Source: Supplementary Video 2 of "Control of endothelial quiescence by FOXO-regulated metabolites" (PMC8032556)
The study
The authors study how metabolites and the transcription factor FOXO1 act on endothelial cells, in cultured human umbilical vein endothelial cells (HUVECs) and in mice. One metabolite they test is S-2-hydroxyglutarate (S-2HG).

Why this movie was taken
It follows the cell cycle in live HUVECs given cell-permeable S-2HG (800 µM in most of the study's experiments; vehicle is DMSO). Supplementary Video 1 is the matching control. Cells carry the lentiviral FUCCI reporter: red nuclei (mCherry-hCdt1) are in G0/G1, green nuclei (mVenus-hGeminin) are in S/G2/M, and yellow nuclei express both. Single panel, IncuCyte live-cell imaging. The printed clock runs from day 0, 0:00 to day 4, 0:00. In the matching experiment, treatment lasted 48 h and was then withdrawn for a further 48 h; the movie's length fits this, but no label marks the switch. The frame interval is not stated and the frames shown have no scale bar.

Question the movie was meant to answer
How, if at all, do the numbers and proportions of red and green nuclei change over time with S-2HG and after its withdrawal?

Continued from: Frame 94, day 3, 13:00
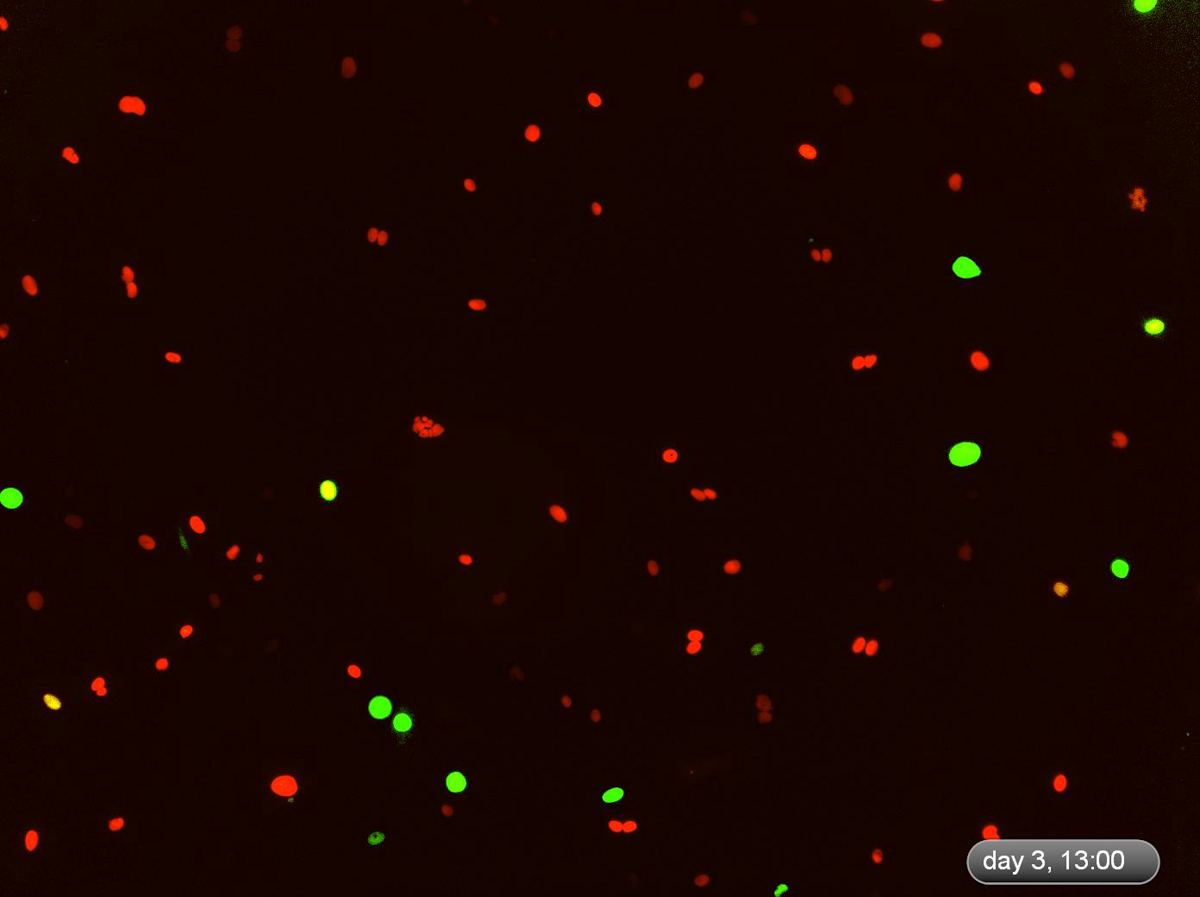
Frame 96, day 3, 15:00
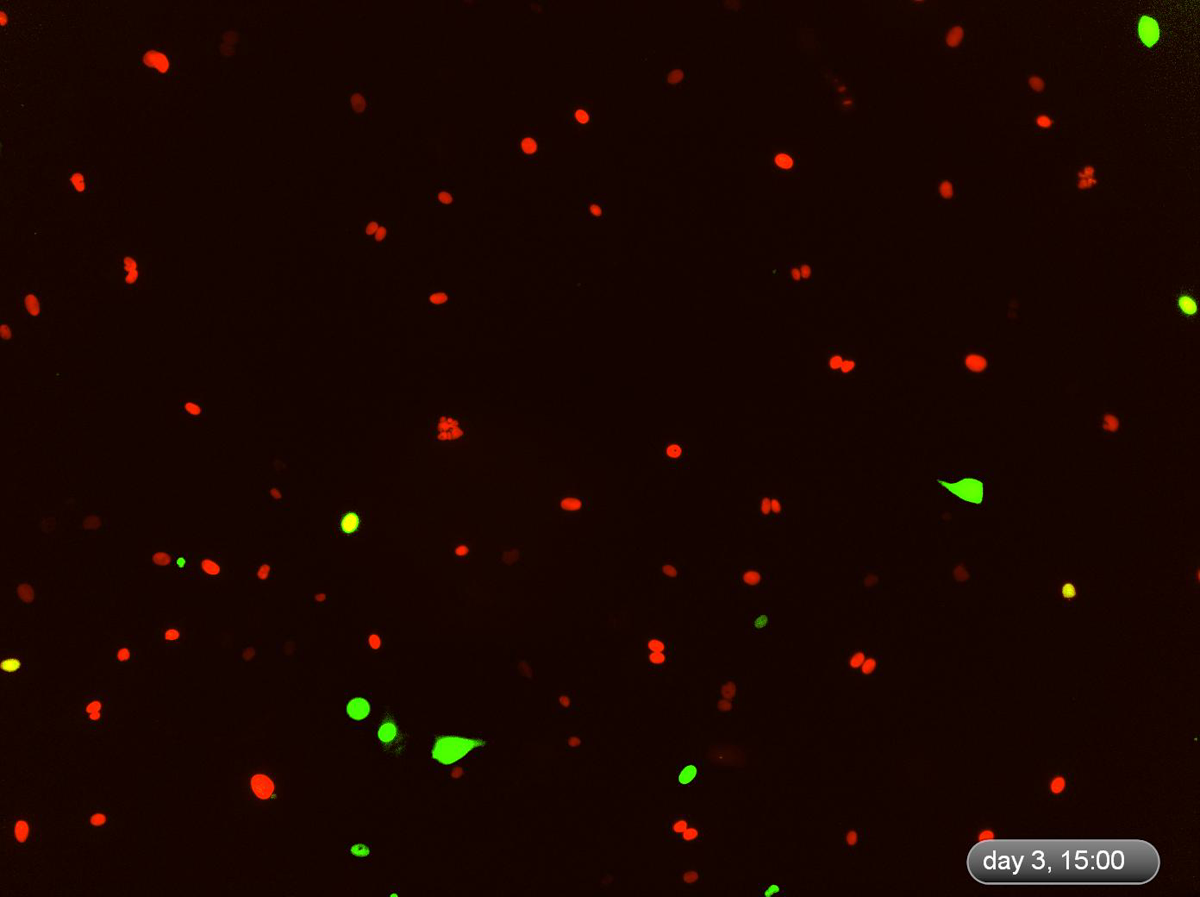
Released cells are now leaving S/G2/M as mitosis gathers pace. An irregular hGeminin nucleus at upper right loses its signal by 14:00, leaving two very dim hCdt1 nuclei that touch, so its nucleus probably divided. The hGeminin cell at the left edge also goes dark within an hour, but leaves one dim, lobed hCdt1 nucleus: an undivided exit, probably through failed mitosis. Another at right swells into a sphere and vanishes by 15:00 without resolved daughters.

Two large, smooth hGeminin nuclei, at right and at lower left of centre, give way by 15:00 to signal filling tailed cell bodies. Envelope breakdown at mitotic entry is likely, given the similar cell that later divided, but leakage remains possible. The one at right is the polyploid nucleus, which gained hGeminin some sixteen hours ago and has since lost about half its hCdt1.

The two small hCdt1 nuclei at left have moved well apart, confirming sisters. A dim hCdt1 nucleus near the top right breaks into two specks within a smear, perhaps another division poorly reported by hGeminin.

In the small double-positive nucleus at right hGeminin keeps rising while hCdt1 is unchanged, so S entry is still unproven. The multilobed cluster and most tight pairs remain hCdt1-only.

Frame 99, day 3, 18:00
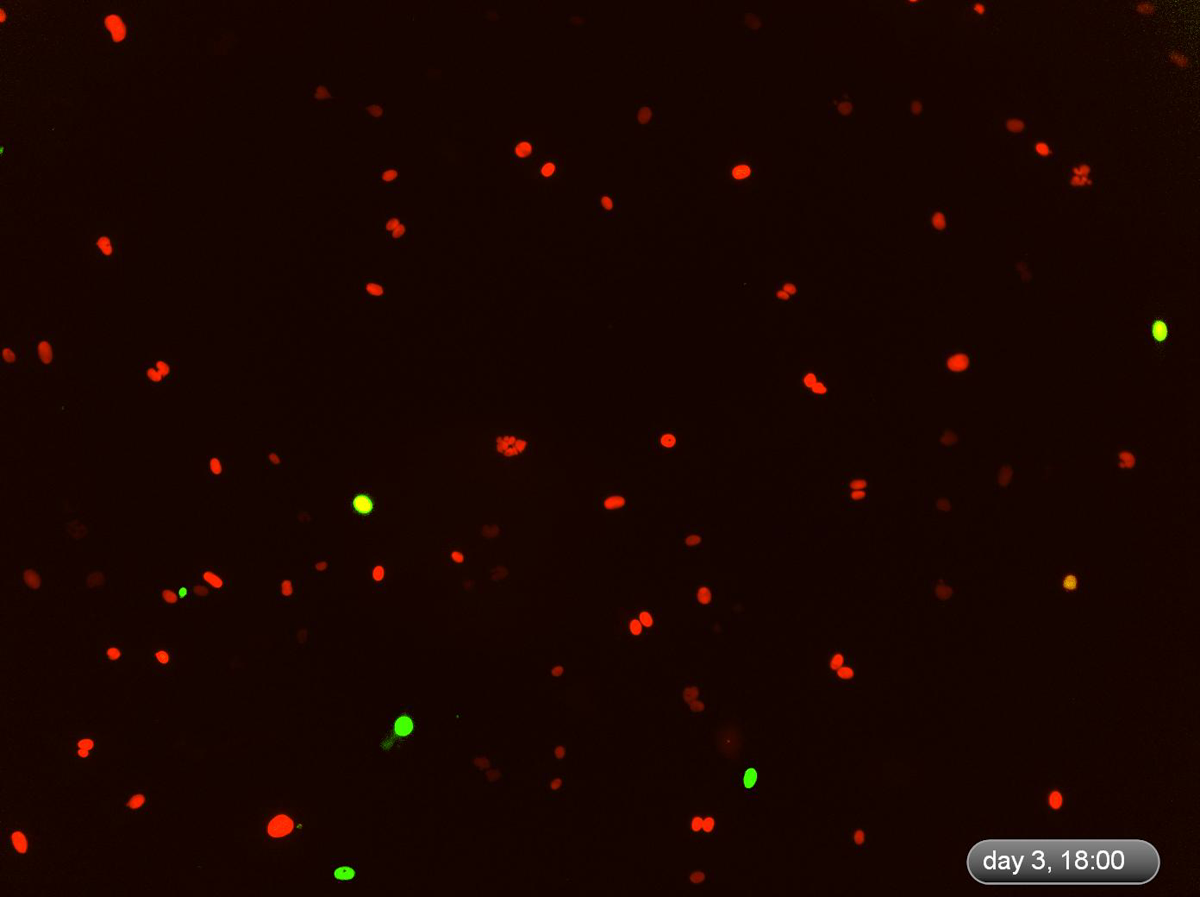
Released cells are finishing the cycle as a loosely synchronised wave. Both tailed, hGeminin-filled cells divide: at 16:00 each holds two adjacent dim hGeminin bodies, and by 17:00 each has left two dim hCdt1 nuclei. This supports mitotic entry over leakage and suggests APC/C finishes clearing hGeminin around cytokinesis. One of them is the polyploid nucleus, and its two daughters move apart. This cell left S/G2 undivided under S-2HG, rested for two days, then took about seventeen hours from hGeminin gain to division, so neither undivided exit nor probable tetraploidy was a permanent block. The two faint nuclei of the upper-right cell still touch, so its cytokinesis is unproven. The hCdt1 smear near the top right and a newly smeared hCdt1 nucleus at upper left each resolve into separating nuclei, again without clear hGeminin.

Other exits differ. The large round hGeminin body at lower left vanishes within an hour without visible daughters, so death or detachment is possible, while a dim one fades over about two hours.

hGeminin-positive bodies fall from about fifteen to eight, partly because several leave the field. I see no new S entry, and the small double-positive nucleus at right loses about half its hGeminin while keeping hCdt1, an apparently aborted attempt. The new daughters' G0 or G1 status remains open.

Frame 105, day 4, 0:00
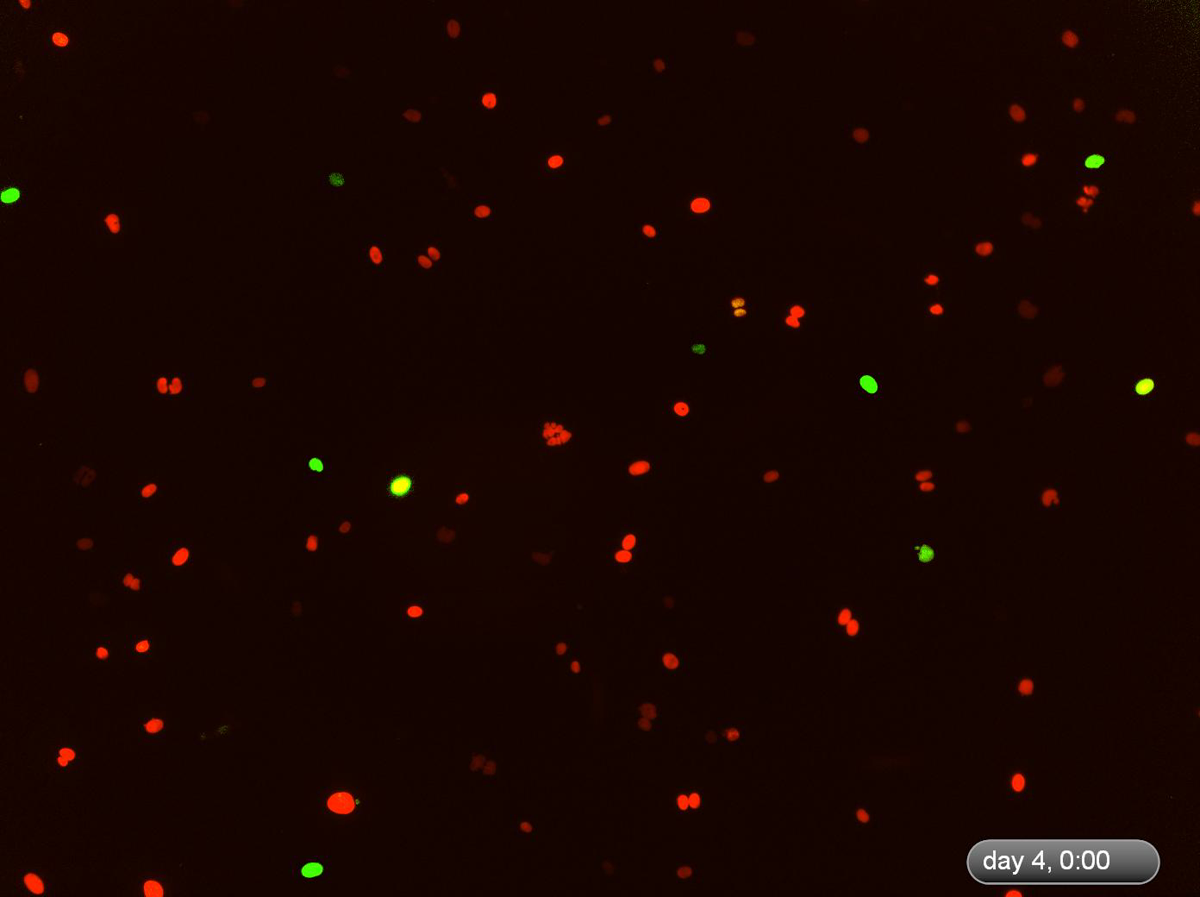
Two days after withdrawal, released cells are still entering S phase, so recovery continues rather than ending with one wave of division. At least five nuclei gain hGeminin: right of centre, one rises from 19:00 with little visible hCdt1, and others brighten after 20:00 beside a double-positive nucleus, at right and at upper right. Two more remain weak. About eleven hGeminin-positive cells are now in view, though one migrated in.

A tight hCdt1 pair gains hGeminin in both nuclei by 0:00. It is the pair left when one cell lost hGeminin at 6:00 without its nuclei separating, so it is very probably a binucleate cell made by failed cytokinesis, now trying to re-enter S as a unit. It may still abort, as an earlier pair did.

At lower left, hGeminin fills a cell that rounds up by 20:00, stays round for about two hours, then vanishes, leaving faint specks; prolonged mitosis ending in death or detachment is likely. A large hCdt1-only nucleus at right divides at 23:00, again escaping hGeminin, whereas the small double-positive nucleus reverts undivided by 19:00.

Most cells remain hCdt1-only, including the multilobed cluster, so the arrest is reversible for many cells but incompletely reversed. In the matching control, wash also raises hGeminin sharply and sooner, so fresh medium probably drives part of this re-entry.

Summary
These HUVECs move between cycling and a G0/G1-like state, read from hCdt1 and hGeminin. At day 0, 0:00 they were asynchronous, with about a quarter to a third hGeminin-positive. Under S-2HG, S entry continued through 7:00, became rare by 13:00, then stopped visibly. hGeminin cells rounded up without dividing, about 60% of them by 17:00, probably held in mitosis; S/G2/M then emptied through apparent death and undivided exit more than division. By day 2, 0:00 most cells were adherent, migrating and hCdt1-only, and only two conspicuous hGeminin signals remained.

After the marked wash, a few cells gained hGeminin by 14:00 and about two dozen were positive by day 3, 3:00, mostly after 16:00. That lag fits exit from G0-like quiescence. Rapid hGeminin loss with separating daughters, as expected when APC/C acts at mitosis, followed around day 3, 7:00–17:00. hGeminin-positive cells dropped to eight or nine at 18:00, then reached about eleven by day 4, 0:00 as new cells entered S. Many hCdt1-only cells, including the multilobed cluster present from early on, showed no re-entry.

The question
Largely answered, with the control. During exposure the hGeminin-positive fraction fell from about 29% (day 0, 0:00) to about 3% (day 2, 0:00). The hCdt1-only number stayed near level (about 70–75), so its proportion rose mainly because S/G2/M cells were lost. In the control movie the fraction dipped to 5–8% near 15:00 as cells divided, then refilled to about 20% within hours; hCdt1-only nuclei rose from about 74 to 109 by 48 h. A lasting block to S entry and missing divisions are therefore specific to the S-2HG culture. After withdrawal hGeminin-positive cells recovered to roughly 30% (day 3, 3:00), hCdt1-only cells fell to just over 50, and divisions followed, so many cells were reversibly arrested. The wash itself also stimulates: in the control hGeminin rose from about 15% to 35–40% within 14–18 h. Released cells respond to the same medium change about ten hours later, and stood at roughly 13% at day 4, 0:00 against 25% in the control. One field per condition, field shifts and hCdt1-only divisions make counts approximate.

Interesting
First, S-2HG-treated cells seem to be caught in mitosis. One spread its hGeminin, rounded at 9:00, stayed a sphere for eleven hours and fragmented, whereas a control cell with the same start split within two hours. Others became single or lobed hCdt1 nuclei undivided, as in mitotic slippage or direct G2-to-G1 collapse (PMC12316910). The rounding and lack of division are clear; mitotic arrest is likely but not proven. Labelled histone and tubulin, phospho-histone H3 and a caspase reporter would test it.

Second, undivided exit was not final. The largest hGeminin nucleus became one large hCdt1 nucleus on day 0 without dividing, rested until day 2, 23:00, regained hGeminin and divided into two by day 3, 17:00. The lineage is clear; tetraploidy is inferred from about twice the usual nuclear area. DNA content and EdU, linked to tracking, would show whether it replicated from 4N.

Third, hGeminin gain was not always commitment. One nucleus lost hGeminin under S-2HG, gained and lost it after the wash, then gained it again, keeping hCdt1 throughout. In other work APC/C-Cdh1 inactivation stays reversible until Rb is inactivated when CDK4/6 activity is lacking (PMC7576148), which might apply here. Another nucleus stayed double-positive for all four days. A pair formed by division without separation on day 3 switched hGeminin on in both nuclei together, as shared cytoplasm predicts. The behaviour is fairly certain, the mechanism a guess; CDK2, phospho-Rb and PCNA reporters plus a membrane marker would test it.

